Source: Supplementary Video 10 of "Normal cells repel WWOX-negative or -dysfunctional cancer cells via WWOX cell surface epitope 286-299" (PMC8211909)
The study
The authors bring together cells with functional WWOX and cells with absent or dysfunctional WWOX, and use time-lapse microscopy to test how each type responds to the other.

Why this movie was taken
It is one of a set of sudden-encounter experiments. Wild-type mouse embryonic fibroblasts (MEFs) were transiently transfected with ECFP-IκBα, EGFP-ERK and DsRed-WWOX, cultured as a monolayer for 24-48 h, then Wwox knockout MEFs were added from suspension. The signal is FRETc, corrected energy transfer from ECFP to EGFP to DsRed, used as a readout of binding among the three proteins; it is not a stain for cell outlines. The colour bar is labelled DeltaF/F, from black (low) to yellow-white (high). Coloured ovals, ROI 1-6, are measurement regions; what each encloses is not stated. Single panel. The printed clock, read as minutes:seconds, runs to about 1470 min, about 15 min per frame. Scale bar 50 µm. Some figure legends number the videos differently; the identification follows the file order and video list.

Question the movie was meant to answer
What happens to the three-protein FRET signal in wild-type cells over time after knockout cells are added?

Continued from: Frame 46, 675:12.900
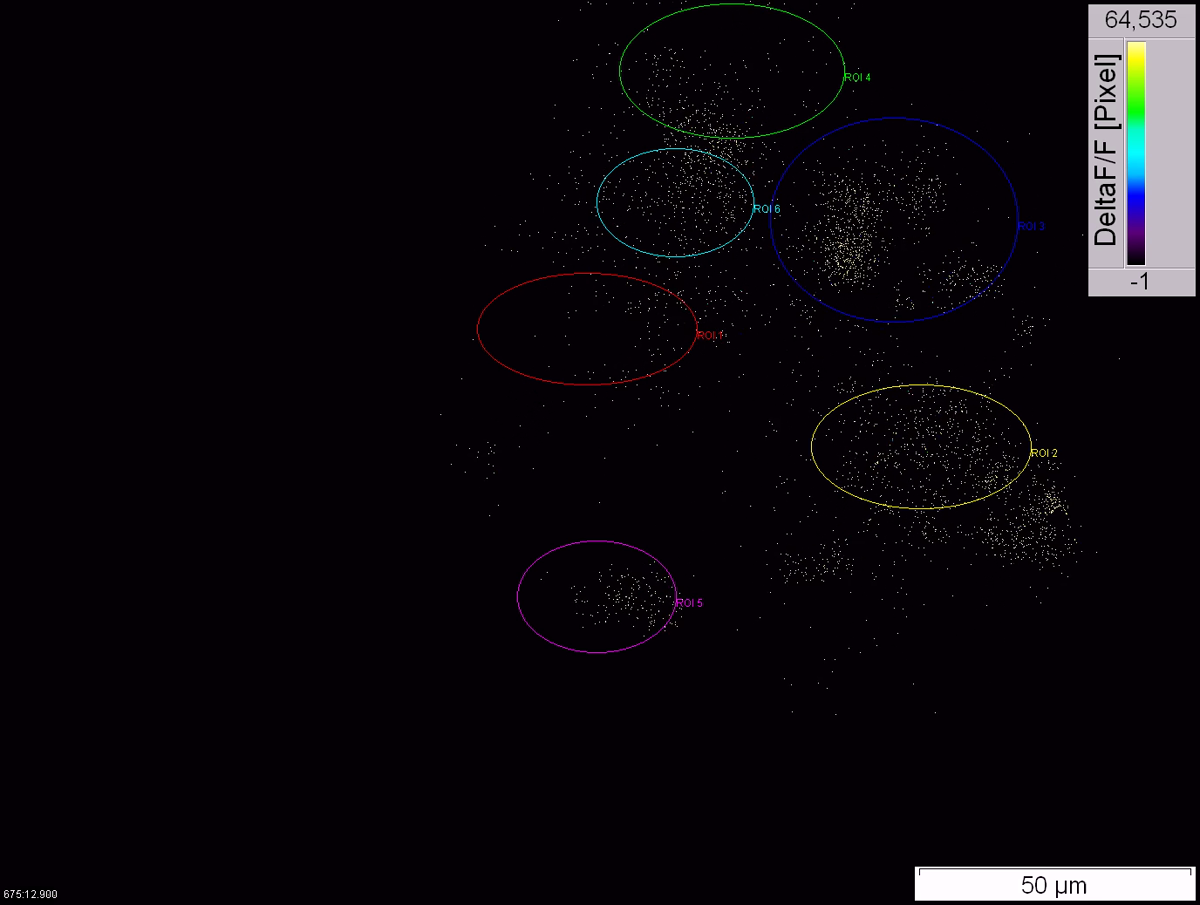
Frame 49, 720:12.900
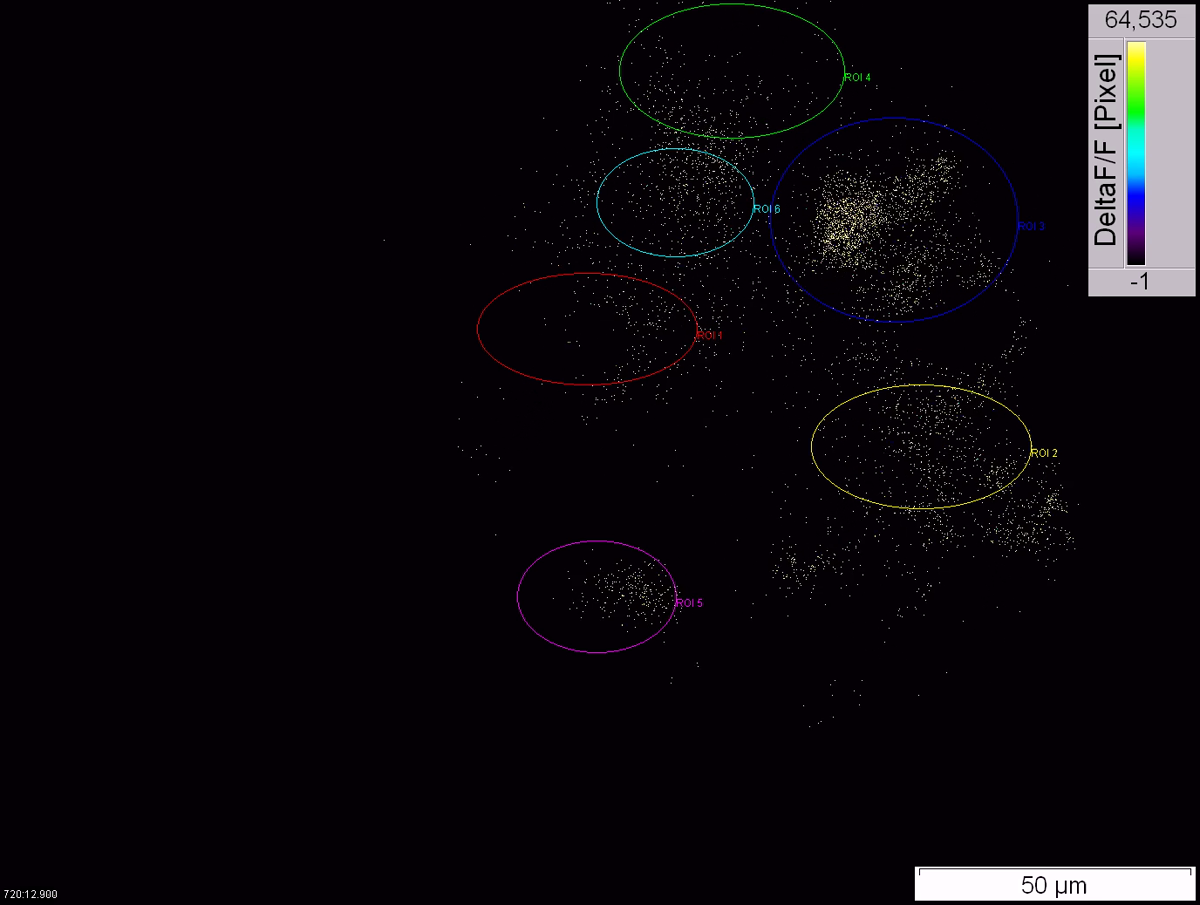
The two ROI 3 cells both carry more three-protein FRET by 720 min. The dense patch packs into a block about 13 × 16 µm, and transmitted light shows that this is the cell that remains round, now compact and sharply edged; thickness can explain much of its brightness. The granular cell beside it is already flattening, and its patches gain signal too, as does an arm along its upper side. Simple spreading should thin that cell's signal, so added reporter or extra IκBα/ERK/WWOX docking may contribute there.

The whole field dips at 690 min and rebounds, with ROI 2 and 6 returning by 720 min to about their 675 min level. Part of the rise since 690 min is therefore shared and probably detection. Compared with 675 min, however, ROI 3 has more than doubled while ROI 2 and 4 are unchanged and ROI 6 is up only slightly, so the remaining gain belongs to these cells. The filling of the gap between their patches fits two cells pressed side by side.

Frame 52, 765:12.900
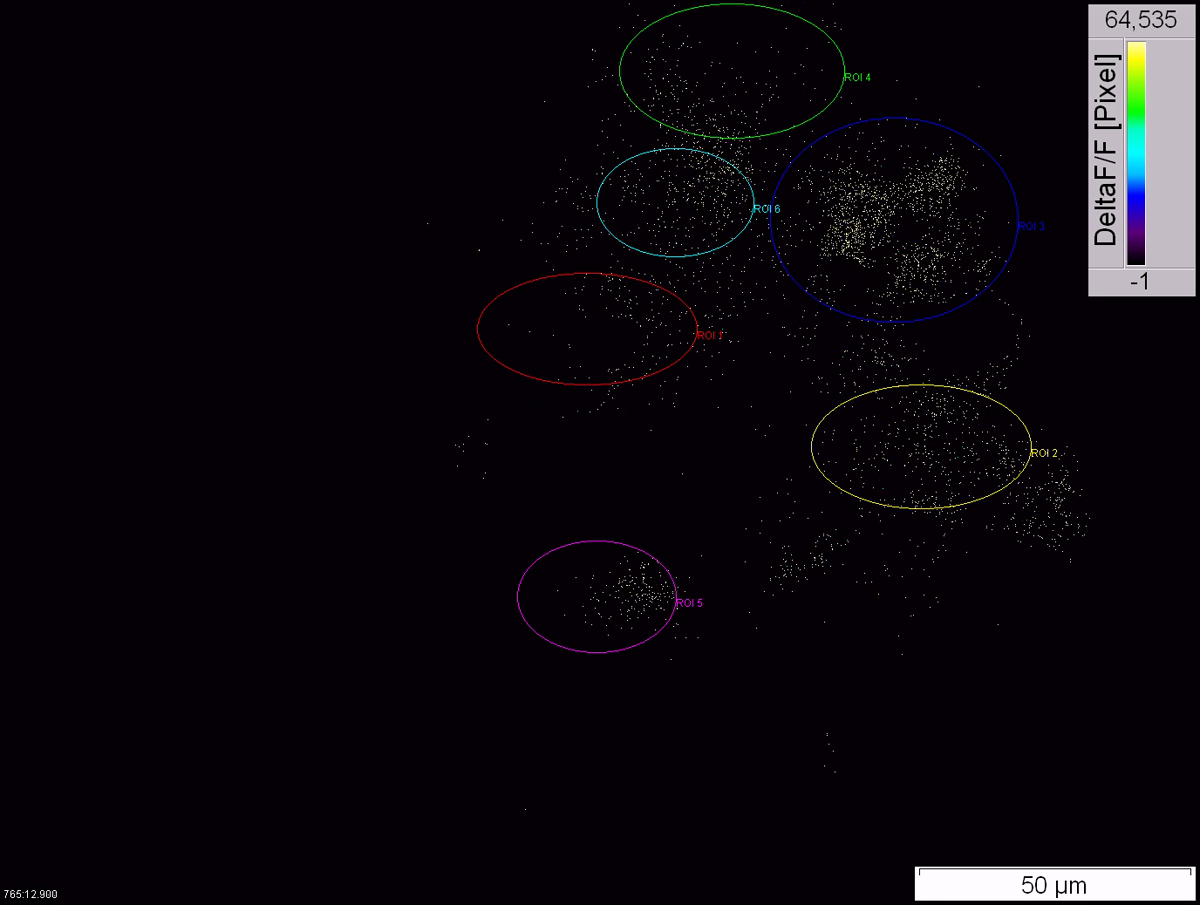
The round ROI 3 cell loses its dense peak between 735 and 765 min, while its flatter partner keeps its signal. In transmitted light the round cell is still raised at 765 min but a thin skirt is extending around it, so it has begun to respread. Flattening explains the loss at least as well as the IκBα/ERK/WWOX complex dissociating, because it falls mainly on the thickest body. The two other patches lie over the upper and lower parts of the flatter cell, and the gap that reopens runs along the border between the two cells. The three lobes therefore belong to two neighbours rather than to cytoplasm around a nucleus.

This sequence, rounding, separation and staggered respreading, strengthens the case for division.

The fibroblast outside ROI 2 shifts outward slightly. ROI 1, 2 and 5 thin modestly, so part of the fall is shared. Small round cells still touch the border of the flatter cell in transmitted light, with no matching change in its signal.

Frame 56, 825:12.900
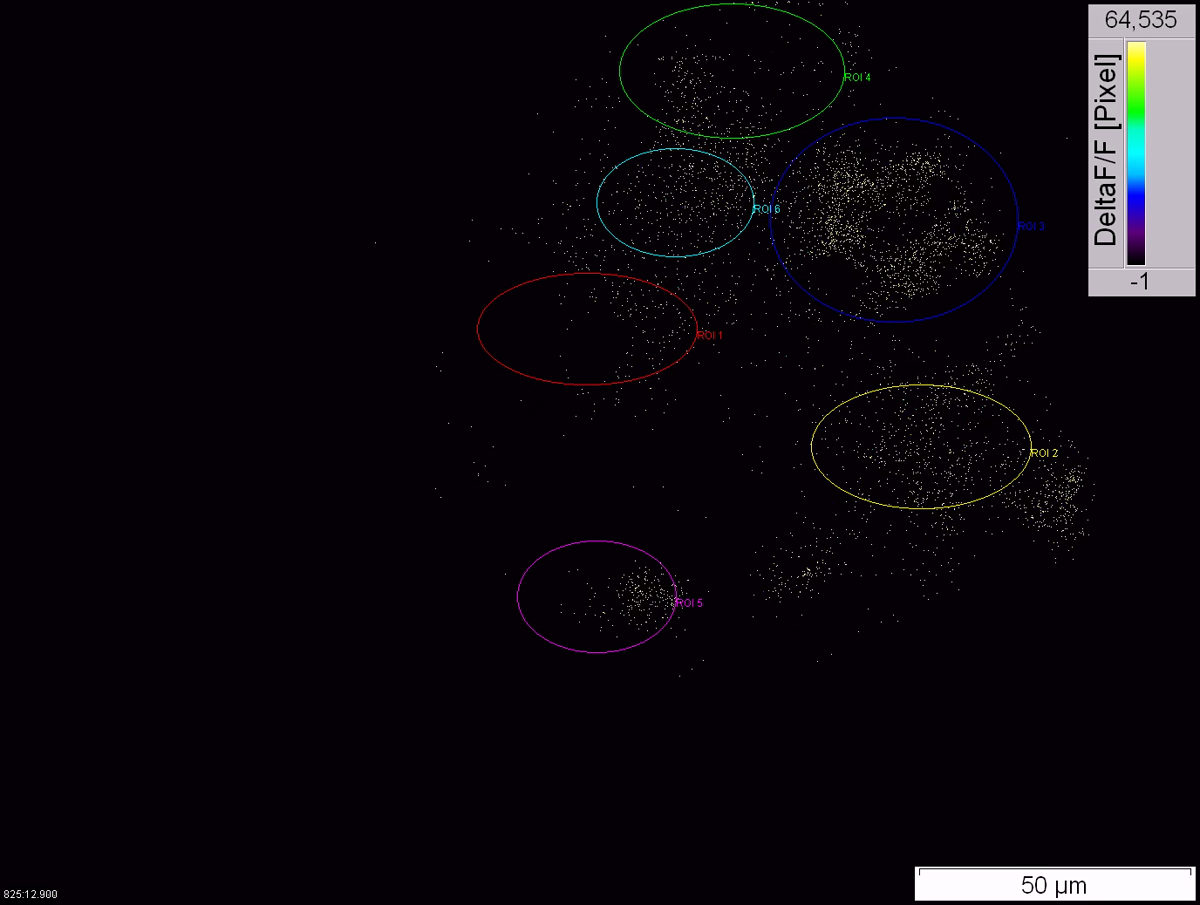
The second ROI 3 cell flattens, so two spread cells now lie side by side. In transmitted light its raised body subsides between 765 and 825 min and a straight border forms between it and its partner. The three-protein FRET spreads with them: the lower lobe reaches farther under the outer cell and grows into a broad arc by 825 min, making an incomplete ring. The signal-poor centre, roughly 10 µm across, straddles the cell border, so the ring is made by two adjoining cells and its centre is not a single nucleus.

The signal of the inner cell fluctuates without draining as it spreads, so flattening alone may not suffice; added IκBα/ERK/WWOX docking or more reporter could contribute.

Below ROI 2, a compact focus appears at 795-810 min and loosens by 825 min. It lies over a cluster of dark granules in the tapering end of the large fibroblast that fills ROI 2, so granule autofluorescence or trapped reporter is as likely as new complex. The fibroblast outside ROI 2 strengthens modestly, while ROI 5 and 6 show no clear trend.

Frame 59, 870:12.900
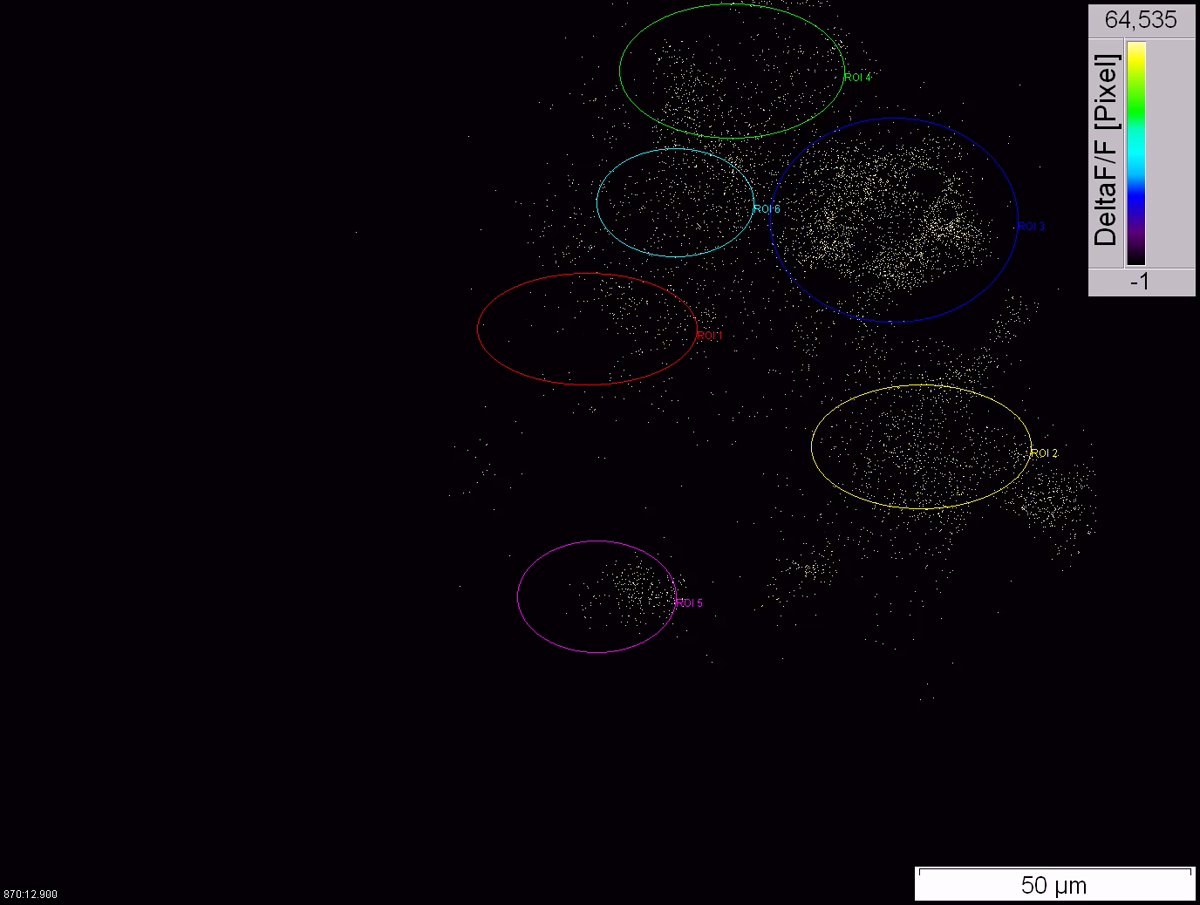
The two ROI 3 cells now carry three-protein FRET over most of their area. The ring closes by 840 min and the region gains about a third over 825 min. By 870 min the highest density has moved to the outer cell, near the small round cell at its edge, without emptying the inner one. The inner cell is still flattening in transmitted light, and spreading alone should thin its signal, so more IκBα/ERK/WWOX docking or reporter accumulation in the daughter-like pair is plausible. ROI 2 and 4 also rise, so some of the gain is shared across the field.

The signal-poor centre narrows to an oblique gap near the border between the two cells. A sharper round gap about 5 µm across lies in the upper part of the outer cell, beside refractile beads on its margin; it is small for a nucleus and could be a vacuole or a space under a bead.

Above ROI 2, a thin strip about 18 µm long becomes clearer from 840 min, probably a cell margin or process. Changes in ROI 5 and in the granular end of the ROI 2 fibroblast are transient.

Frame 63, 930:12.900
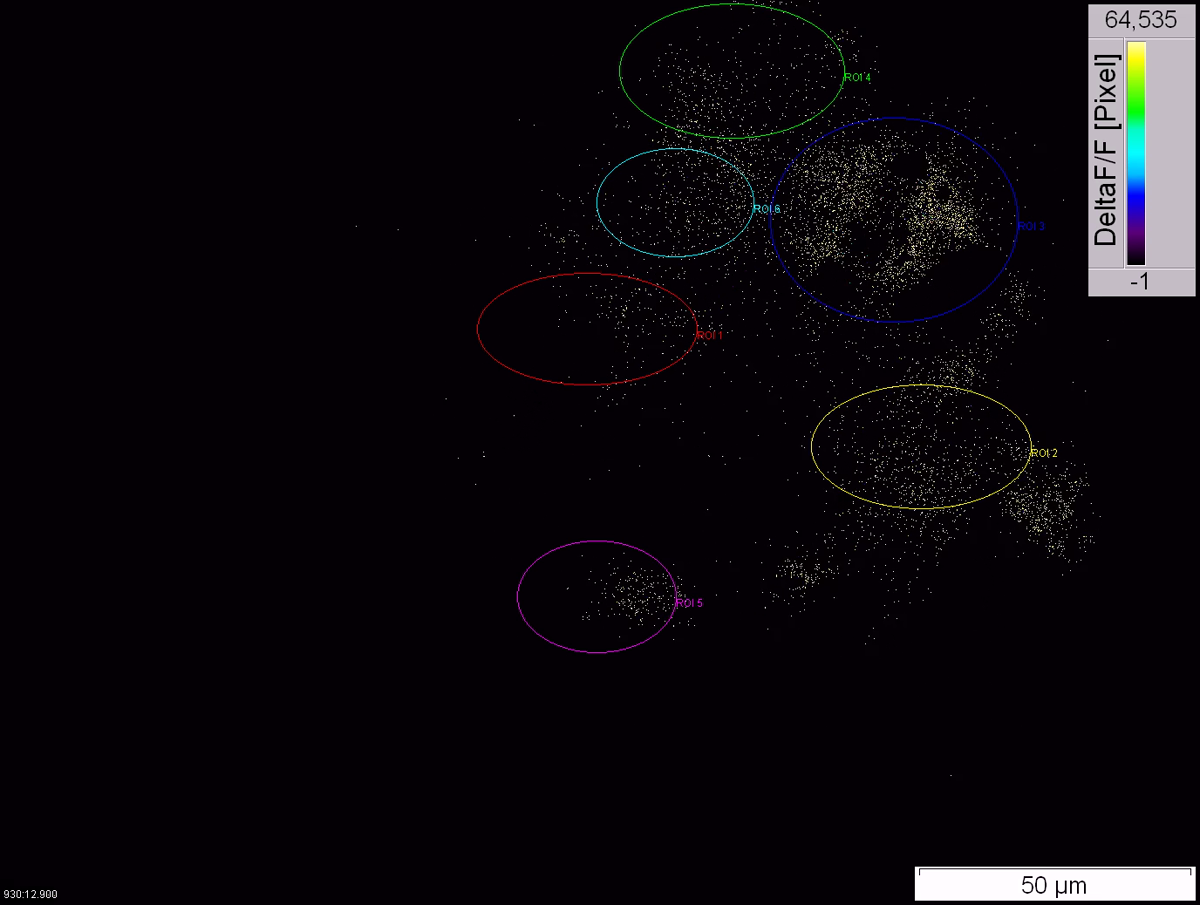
The ROI 3 signal separates into two bodies because two cells lie there. The region as a whole loses nothing: three-protein FRET stays near its highest level while the dense part settles in the outer cell from 885 min and a gap opens from 900 min. By 930 min the gap is about 8 µm wide in its lower part. In transmitted light a raised ridge marks the border between two flat cells, and the upper part of the split follows it; the wider lower part lies just inside the inner cell, where signal is sparse. No new separation or deep folding of one cell is needed.

The outer cell's density could reflect thickness where the small round cell presses on its edge, more reporter, or more IκBα/ERK/WWOX docking. That small cell is unlabelled in identity, so its contact cannot be called a knockout encounter.

The small round gap has lasted about an hour but now merges toward the split. The fibroblast outside ROI 2 briefly thins and then strengthens, the strip above ROI 2 persists and ROI 4 keeps its recent gain.

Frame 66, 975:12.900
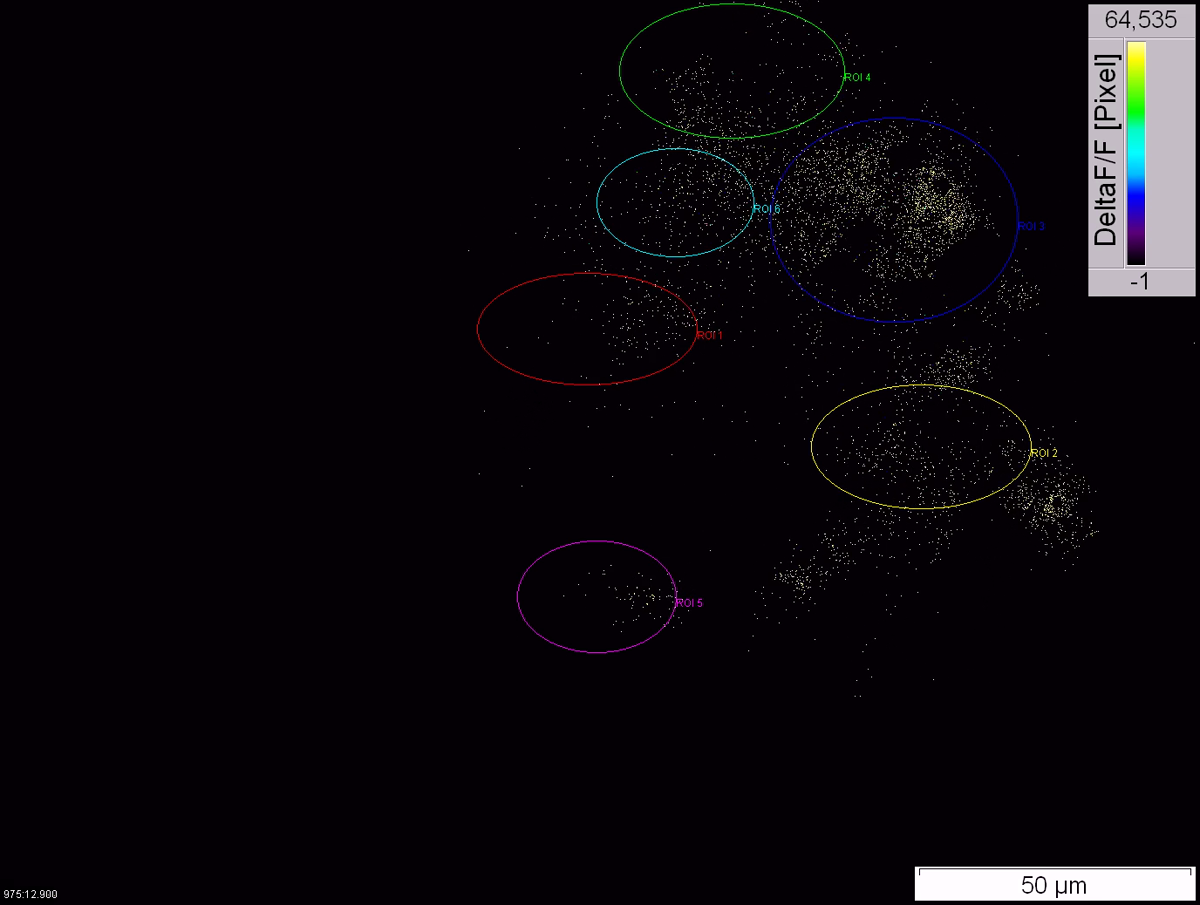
The two ROI 3 cells stay side by side while their signal shifts within them. Three-protein FRET packs into a focus about 10 µm across in the outer cell by 960 min, then loosens by 975 min as weaker signal bridges the upper part of the border. Transmitted light shows no rounding or movement to match, so this could be local docking, reporter movement or fluctuating detection.

ROI 5 changes more plainly: its signal fades from 945 min and is down to sparse remnants, about a third of the 930 min level, by 975 min. The cell itself remains spread in the same place, with its nucleus and nucleoli still clear in transmitted light. It has therefore lost three-protein signal without leaving or obviously thinning; loss of the complex, of one reporter or of IκBα would all fit. ROI 1 holds and ROI 2 thins more modestly, so a uniform detection loss cannot explain it.

The fibroblast outside ROI 2 keeps the several-fold gain it has built up since about 500 min. Below ROI 2 the signal draws out along the tapering body of the ROI 2 fibroblast, and a break in the strip above it is too brief to read as withdrawal.

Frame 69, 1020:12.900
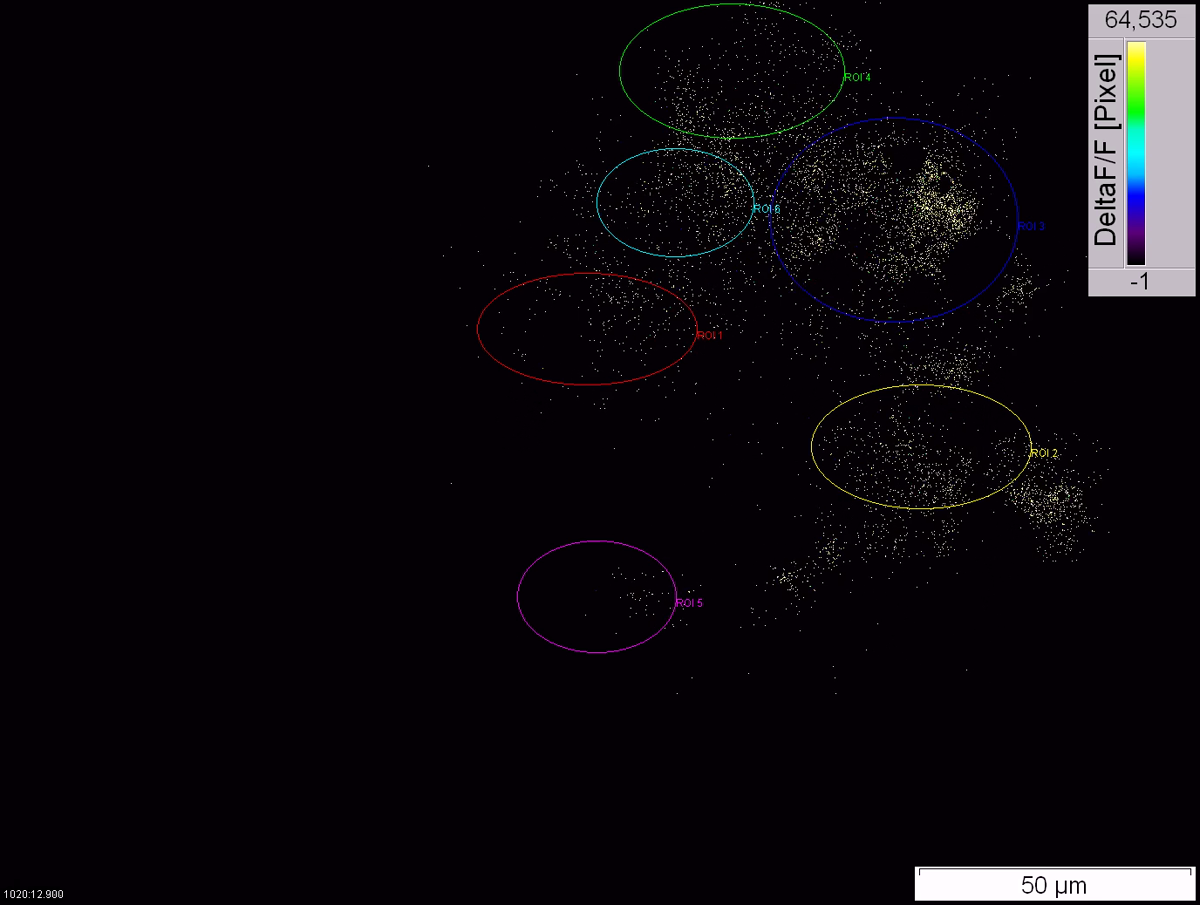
The outer ROI 3 cell again holds the densest three-protein FRET, with a core by 1005 min that thickens by 1020 min. The jump from 1005 to 1020 min is not private to it, however: the inner cell gains by a similar fraction, and ROI 1, 2, 4 and 6 all rise by about a quarter or more. Most of that step is therefore probably detection or focus. What persists is the difference between the two cells, with the outer one now the brighter. In transmitted light both remain flat, so repeated contraction of a single cell does not account for the core; more reporter, local thickness under the small round cell at its edge, or more IκBα/ERK/WWOX docking could.

A round gap about 3 µm across, sharply rimmed by signal at 1020 min, suits a vacuole or fold better than a nucleus.

ROI 5 stays sparse despite the shared rise, so its earlier loss is real for that cell. The signal below ROI 2 breaks into pieces along the granular end of the ROI 2 fibroblast. The strip above ROI 2 is continuous again by 990 min.

